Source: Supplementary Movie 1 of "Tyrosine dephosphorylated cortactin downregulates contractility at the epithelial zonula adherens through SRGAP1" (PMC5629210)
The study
The authors use cultured human Caco-2 epithelial cells to study how contractility at cell-cell junctions is regulated, focusing on the scaffold protein cortactin, the Rho GTPase-activating protein SRGAP1 and hepatocyte growth factor (HGF).

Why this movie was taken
It is part of the tests of cell movement within confluent monolayers. Three panels, left to right: control (Ctrl), HGF, and SRGAP1 siRNA knockdown plus HGF (SRGAP1 KD + HGF). siRNA (50 nM) was given 48 h before HGF (50 ng/ml, 16 h); cells were imaged in medium with 2% serum, with or without HGF. Grey shows nuclei labelled with NucBlue; cell borders are not labelled. Round dots mark the centres of nuclei; the red lines appear to be the nuclear tracks, and are already drawn in the first frame. Long tracks of dividing cells were left out of the authors' analysis. The movie covers 6 h in 120 frames (about 3 min per frame, inferred); no clock is printed. Scale bar 20 µm.

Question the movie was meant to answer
How do nuclei move within the monolayer in each of the three conditions, and do the conditions differ?

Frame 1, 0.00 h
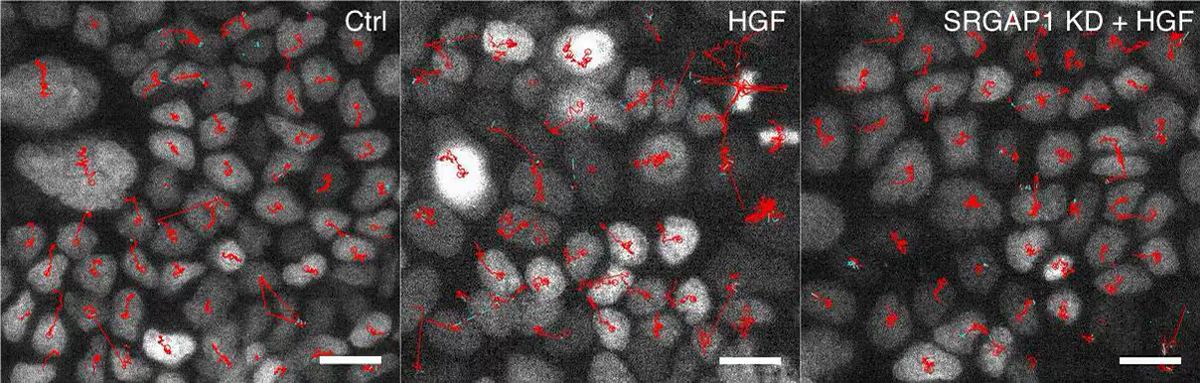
These Caco-2 cells form a confluent epithelial sheet, in which each cell is held to its neighbours by E-cadherin junctions coupled to contractile actomyosin. RhoA sustains that contractility, and tension at the junctions helps restrain cells from slipping past one another. HGF, acting through its receptor Met, is known to loosen epithelia and promote motility. SRGAP1 can switch Rho-family GTPases off, so the third condition asks whether HGF needs it to mobilise the sheet, plausibly by lowering junctional tension. Nuclei stand in for cell position, although a nucleus can also shift inside a stationary cell.

All three monolayers are still populated by close-set nuclei, with no sign of scattering. Control nuclei are mostly small and crowded, apart from two very large, possibly polyploid ones. HGF nuclei vary more in size and NucBlue intensity, and two compact, very bright bodies there are probably condensed mitotic chromosomes; the longest tracks cluster nearby, so division may explain them better than migration. Knockdown nuclei are fairly evenly spaced.

Because the tracks are already drawn, they preview movement rather than record it so far. Most are short and tortuous, suggesting confined jostling. Several HGF tracks look longer, but control has some straight jumps, possibly linking errors, so no difference is established yet.

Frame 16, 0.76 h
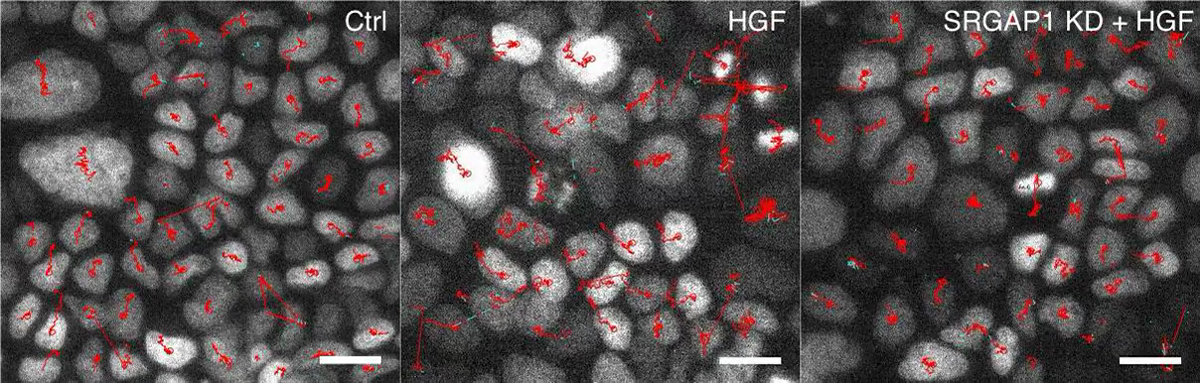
Division, rather than migration, produces the clearest changes in this interval. In the HGF monolayer, one of the compact bright bodies separates into two chromatin masses between 0.61 and 0.76 h, as expected of anaphase, supporting the earlier mitotic reading; its neighbour remains compact. Another HGF nucleus turns granular by 0.61 h, then breaks into bright clumps, probably chromosomes condensing as the cell enters mitosis. In the knockdown sheet, a nucleus already clumped at 0.10 h compacts by 0.25 h into a plate-like body that tilts and reorients without separating, probably because its spindle rotates.

Separating chromosomes can displace tracked centres without cell migration, so long tracks around these cells are poor evidence of motility. HGF can be mitogenic, but these few divisions cannot show that here.

Elsewhere, interphase nuclei in all three sheets shift only slightly and largely keep their neighbours. HGF cells show no clear migratory advantage yet.

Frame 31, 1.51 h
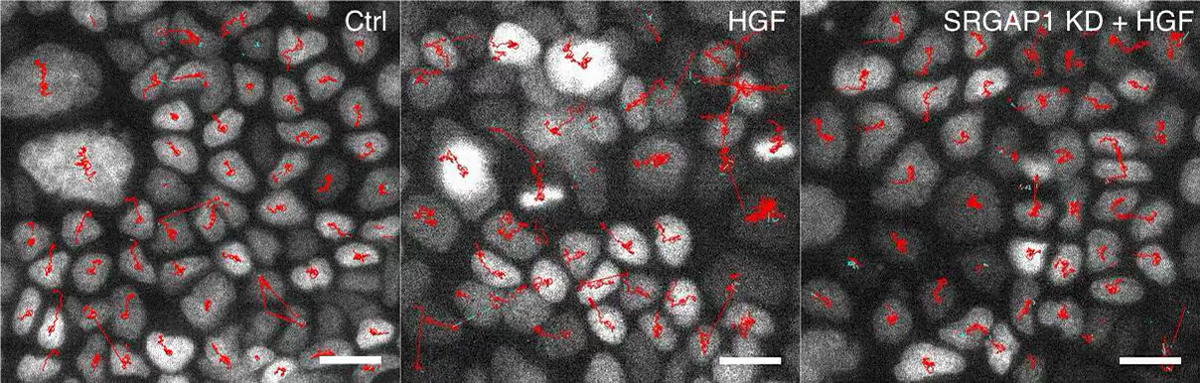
HGF nuclei now move further than control nuclei. Between 0.76 and 1.51 h, non-dividing HGF nuclei shift by a median of about 2.3 µm, against about 0.8-1 µm in control and 1.3-1.5 µm in the knockdown. Part of the HGF shift has a shared direction, although a pale nucleus at the field's side stays put, so the whole field is not simply drifting. Relative to neighbours the gap is smaller (about 1.6, 0.8 and 1.3 µm). This fits HGF loosening the sheet, but it is one field per condition, and the HGF nuclei are less crowded.

The knockdown cell with the tilting plate also divides. Its chromosomes are still in a plate at 0.91 h, split by 1.01 h and lie well apart at 1.11 h; by 1.51 h both daughter nuclei are dimmer as chromatin probably decondenses. They separate within the plane of the sheet, and a straight track along their path shows how segregation can look like migration.

In the HGF sheet, the clumped nucleus gathers into an edge-on plate by about 0.86 h and holds it through 1.51 h. The spindle checkpoint probably delays anaphase until all chromosomes are attached. The compact neighbour of the earlier daughters has not decondensed, so prolonged mitosis or pyknosis are both possible.

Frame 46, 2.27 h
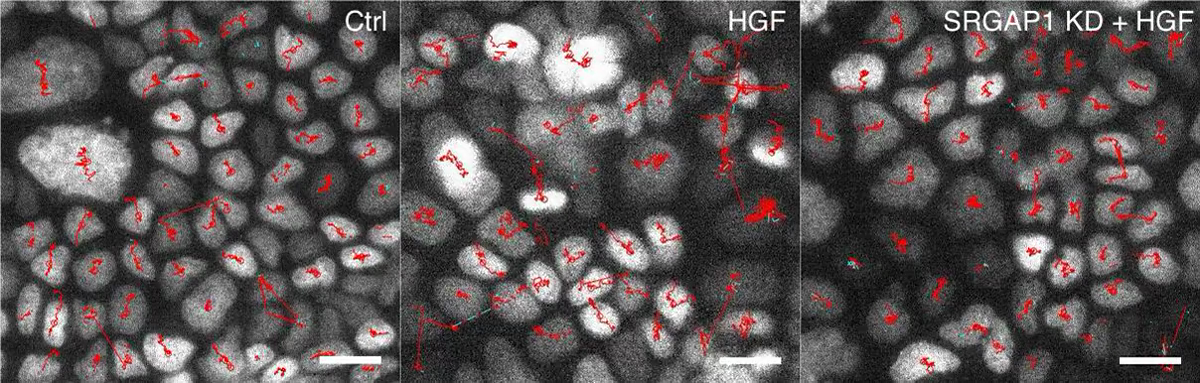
HGF nuclei change position most in this interval, by a median of about 2.6-2.8 µm in 45 min, against 1.2-1.5 µm in control and knockdown sheets. The distances between neighbouring HGF nuclei also change about twice as much as in the other two, so the cells do not only drift together but probably slip past one another, as weaker restraint at their junctions would allow. One very bright HGF nucleus moves off a paler one that lay partly under or over it, exposing more of the pale nucleus. The sheet stays continuous, without scattering. The knockdown sheet behaves like control, which fits a need for SRGAP1, although without labelled borders and with one field each this is only a lead.

The HGF cell at metaphase is still holding its plate, which tilts more steeply by 1.76 h and lies nearly level by 2.27 h without splitting. Spindle forces probably rock it while the checkpoint withholds anaphase. At about 1.4 h, it has lasted roughly twice as long as the knockdown plate did, but one cell cannot link the delay to HGF; imaging stress or a misaligned chromosome could also cause it.

The compact HGF body near the panel's edge thickens slightly but does not dim or divide, so its chromatin remains condensed. In the knockdown sheet, the daughters have dimmed further, consistent with re-entry into interphase.

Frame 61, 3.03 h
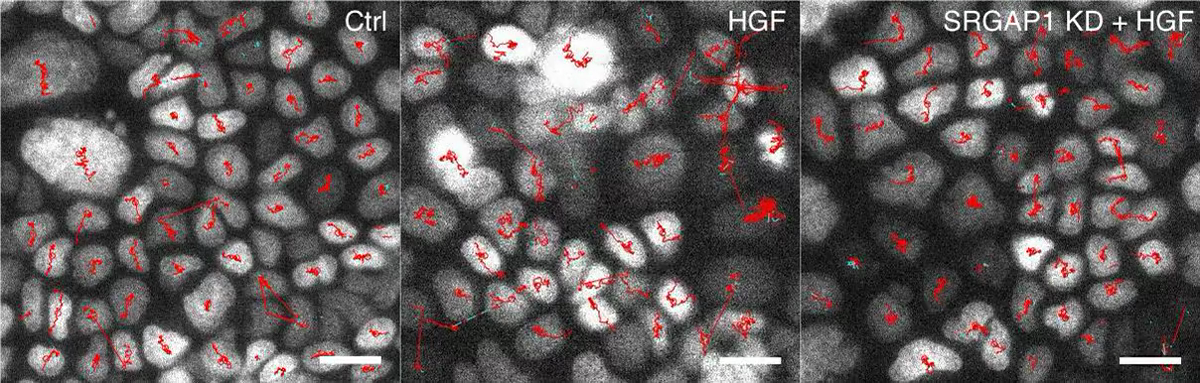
The HGF cell that had held its chromosomes at metaphase finally enters anaphase, so its spindle checkpoint was probably satisfied after about 1.7 h. The plate is intact at 2.57 h and split by 2.62 h. The daughter nuclei dim and round up by 3.03 h, showing that exit was quick once it began and that the delay was not a permanent arrest. They separate in the plane of the sheet, one settling among existing nuclei; a neighbour there narrows, perhaps making room.

Non-dividing HGF nuclei remain the more mobile, shifting by a median of about 2.1-2.2 µm in 45 min, against 1.2-1.4 µm in control and 1.0-1.2 µm in the knockdown. The very bright HGF nucleus continues to pull clear of its pale companion, so that the two now lie largely side by side. Such local repositioning, rather than long migration, is what HGF-treated cells do here.

In the knockdown sheet, another cell enters mitosis: its nucleus turns granular by 2.62 h, becomes a ring of clumps by about 2.8 h and is compact by 3.03 h, as expected of condensing chromosomes gathering on a spindle. The HGF body near the panel's edge stays bright and undivided while its shape changes, so arrested mitosis or pyknosis remains possible.

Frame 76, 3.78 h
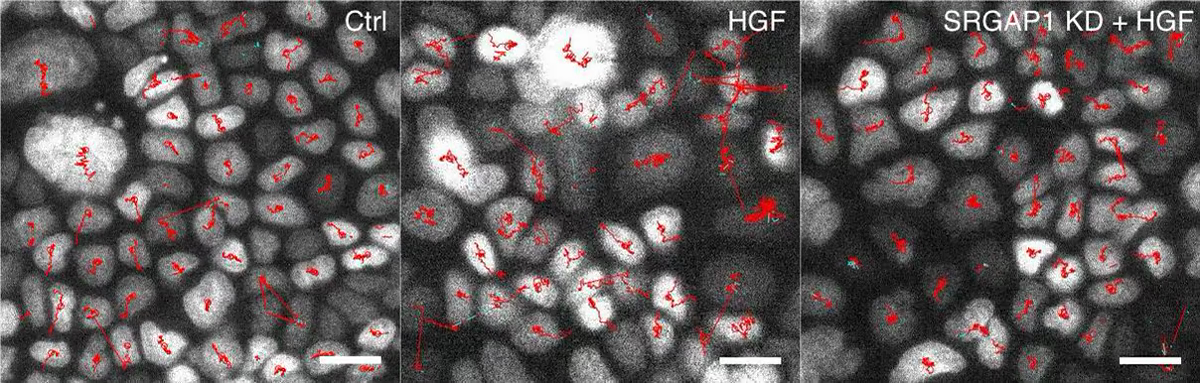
One daughter of the HGF cell that divided at 2.6 h moves in against an existing nucleus. Between 3.03 and 3.43 h, this young nucleus edges towards its larger neighbour until their outlines partly overlap, and it stays there through 3.78 h. Its NucBlue signal falls mainly as it moves in, as expected of chromatin still decondensing after mitosis. The two nuclei probably lie at different heights, one slipping partly under the other. Finding room after division explains this shift at least as well as HGF-driven migration. A nearby nucleus also narrows, suggesting local squeezing.

In the knockdown sheet, the mitotic cell keeps its chromosomes compact for the whole interval while they turn within the cell, so it is probably in prometaphase or metaphase. The compact HGF body near the panel's edge also remains bright and undivided, leaving its fate unresolved.

HGF nuclei away from these cells still move somewhat more, by a median of about 1.7 µm in 45 min against 1.2-1.3 µm in control and knockdown. The difference has narrowed, and nuclei in all three sheets remain within continuous layers.

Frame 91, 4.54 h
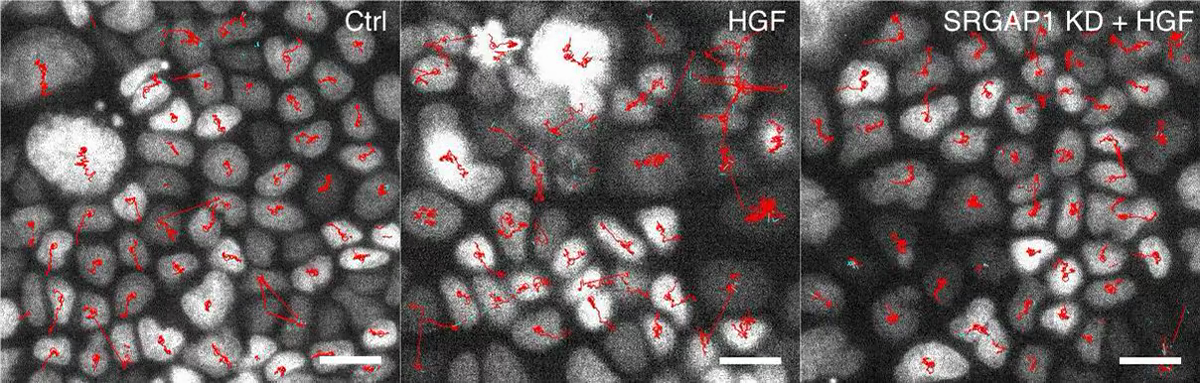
The mitotic cell in the knockdown sheet passes its checkpoint: its chromosomes, compact since about 3.03 h, are still together at 4.03 h and lie in two masses by 4.08 h. The daughter nuclei widen and dim by 4.54 h as chromatin decondenses, and both stay in the plane of the sheet among existing nuclei. Its roughly one-hour wait again shows how variable mitotic timing is between cells.

In the HGF sheet, a bright oval nucleus beside the very large one starts to break up. It is smooth at about 4.0 h, scalloped by 4.25 h and drawn into bright lobes by 4.54 h, without gathering into a ring or plate. This favours apoptotic nuclear budding over mitosis. A pale, elongated nucleus nearby instead becomes a rounder ring of clumps by 4.54 h, as expected of prophase or prometaphase. The compact body near the panel's edge becomes rounder, still without dividing.

Nuclear movement is similar in the three sheets in this interval, with medians of about 1.4 µm in HGF and 1.0-1.2 µm in the others. HGF cells therefore move in uneven bouts, or too few are followed here to show a difference.

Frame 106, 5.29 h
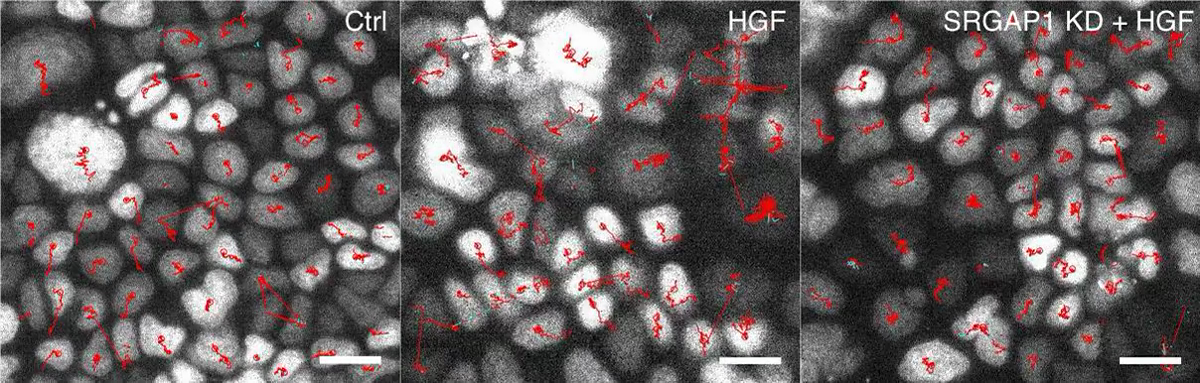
A second HGF cell runs quickly through mitosis while its neighbour disintegrates. The pale nucleus that had formed a ring aligns its chromosomes into a plate by 4.64 h, keeps it through 4.94 h and has separated sister masses by about 5.0 h. Both fade by 5.29 h as chromatin probably decondenses. Metaphase lasted only about 20 min, against roughly 1.7 h in the earlier HGF cell, so HGF does not uniformly delay anaphase.

The lobed nucleus beside the very large one breaks into scattered round bodies from about 4.9 h, as expected of apoptosis. A knockdown nucleus dies faster. It sits intact at 4.74 h among a cluster far from the recent daughters, has broken into granules by 4.89 h, and by 5.0 h has left an empty space, with its fragments spread over the surrounding nuclei. Neighbours may have engulfed them, as many epithelial cells can (PMC11390485), but without borders this is a guess. Neither death can be tied to its treatment.

The compact HGF body near the panel's edge dims and broadens as one round mass, so it may be decondensing without division or moving out of focus. Other HGF nuclei again move about twice as far as control or knockdown nuclei (about 2.1 against 1 µm in 45 min).

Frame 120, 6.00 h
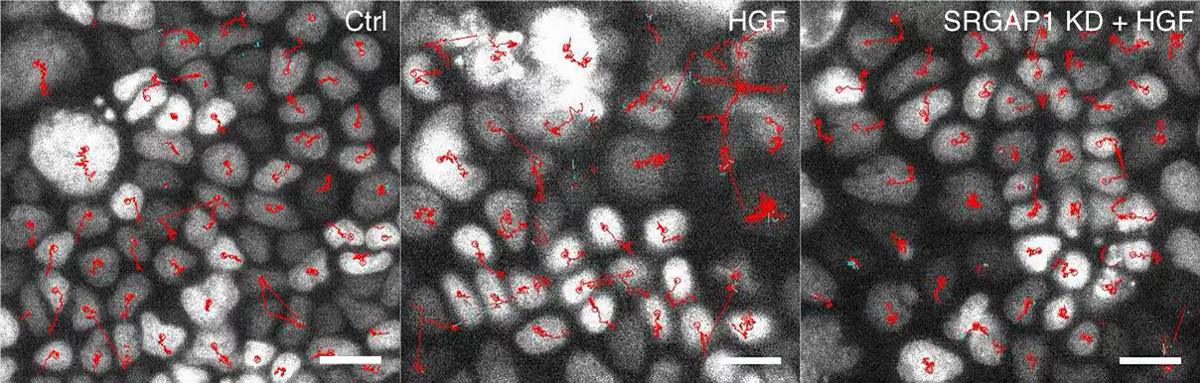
Fragments of the dead knockdown nucleus condense among its former neighbours: bright round bodies lie against at least two surrounding nuclei by about 5.6 h and persist to 6.00 h. Apoptosis remains the best reading, its cause unknown, and the corpse seems shared out locally rather than carried away in one piece. In the HGF sheet, the earlier fragments also stay clustered, so the dead cell's remains have not been cleared. The very large nucleus nearby and a smaller bright body against it become hazier, their glow spreading over a pale nucleus, probably because material lies at different heights.

Knockdown nuclei now shift the most, by a median of about 2 µm in 43 min against 1.4-1.6 µm in HGF and 0.9 µm in control. They move in much the same direction, fastest near one corner, where a large, hollow, bright-rimmed body of unknown identity comes into focus and moves towards the field's edge. A shared pull or slight drift of the field explains this better than cells migrating independently.

The undivided HGF body near the panel's edge broadens and dims into a haze, so whether its chromatin decondensed or left the focal plane remains open.

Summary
These Caco-2 cells stay together as confluent sheets, in which contractile junctions are expected to limit sliding between neighbours. NucBlue shows only nuclei, so junctional tension and SRGAP1 activity are not visible. No sheet scatters. HGF nuclei nevertheless reposition more than control nuclei for much of the 6 h, and knockdown nuclei mostly stay close to control.

Division and death produce the most conspicuous changes. HGF cells separate chromosomes at about 0.7, 2.6 and 5.0 h, and knockdown cells at about 1.0 and 4.1 h. The daughter nuclei dim as chromatin probably decondenses, and those that can be followed stay in the plane of the sheet; one HGF daughter moves in to overlap its neighbour between 3.03 and 3.43 h. An HGF nucleus becomes scalloped by 4.25 h and lies in fragments from about 4.9 h, and a knockdown nucleus shatters between 4.74 and 5.0 h. Both are probably apoptotic. A compact HGF body near the panel's edge stays condensed without dividing until about 4.5 h, then broadens and dims.

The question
The movie answers this partly. Nuclei in all three sheets move over micrometres, not cell lengths. Leaving out dividing, dying and giant nuclei, the three sheets move alike in the first 45 min. After that, HGF nuclei shift by a median of about 1.4-2.8 µm per 45 min, control nuclei by about 0.8-1.4 µm and knockdown nuclei by about 0.9-1.5 µm. Over the first 3 h, the nuclei that could be followed end about 5.2, 3.1 and 3.7 µm from their start. The HGF excess is clearest from 0.76 to 3.03 h and again from 4.54 to 5.29 h, and slight from 3.78 to 4.54 h. It includes changes in spacing between neighbours as well as shared drift. The knockdown sheet breaks the pattern only in the last 43 min, when its nuclei shift together by about 2 µm.

This fits HGF loosening the sheet through SRGAP1, but does not establish it. There is one field per condition, and the HGF nuclei are less crowded, which alone could allow more movement. The longest drawn HGF tracks cluster around dividing cells and should not be counted. Replicate fields matched for density, and knockdown without HGF, are needed.

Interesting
1. Two HGF cells held metaphase for about 1.7 h and 20 min. The difference in timing is fairly certain, but its cause is not. Crowding, chromosome attachment errors or imaging stress could prolong checkpoint signalling. The compact edge body may be a longer arrest that ended without division, or a dying cell. Time many mitoses in each condition with H2B and tubulin reporters, at lower light exposure.

2. A knockdown nucleus breaks up and vacates its place within about 15 min, and its fragments come to lie over nearby nuclei; HGF fragments also remain in place. Engulfment by neighbours is plausible, as many epithelial cells can digest nearby corpses (PMC11390485), but fragments lying above the sheet would look the same. Death is likely, its link to either treatment is unsupported, and NucBlue phototoxicity is an alternative. Image caspase activity, E-cadherin and myosin in three dimensions, with unstained controls.

3. A giant control nucleus becomes rounder between 0.00 and 6.00 h, its length-to-width ratio falling from about 1.7 to 1.2. Its area changes little until 3 h, then falls by about 13%. Its NucBlue signal rises, but so does that of most nuclei, so dye uptake is a simpler explanation than condensation. Small bodies beside it, faint by 1.5 h and clear by 3 h, could be micronuclei or a neighbour's debris. The rounding is clear, but its cause, perhaps less flattening of the cell, is a guess. Test with lamin and actin labels, DNA content and caspase imaging.

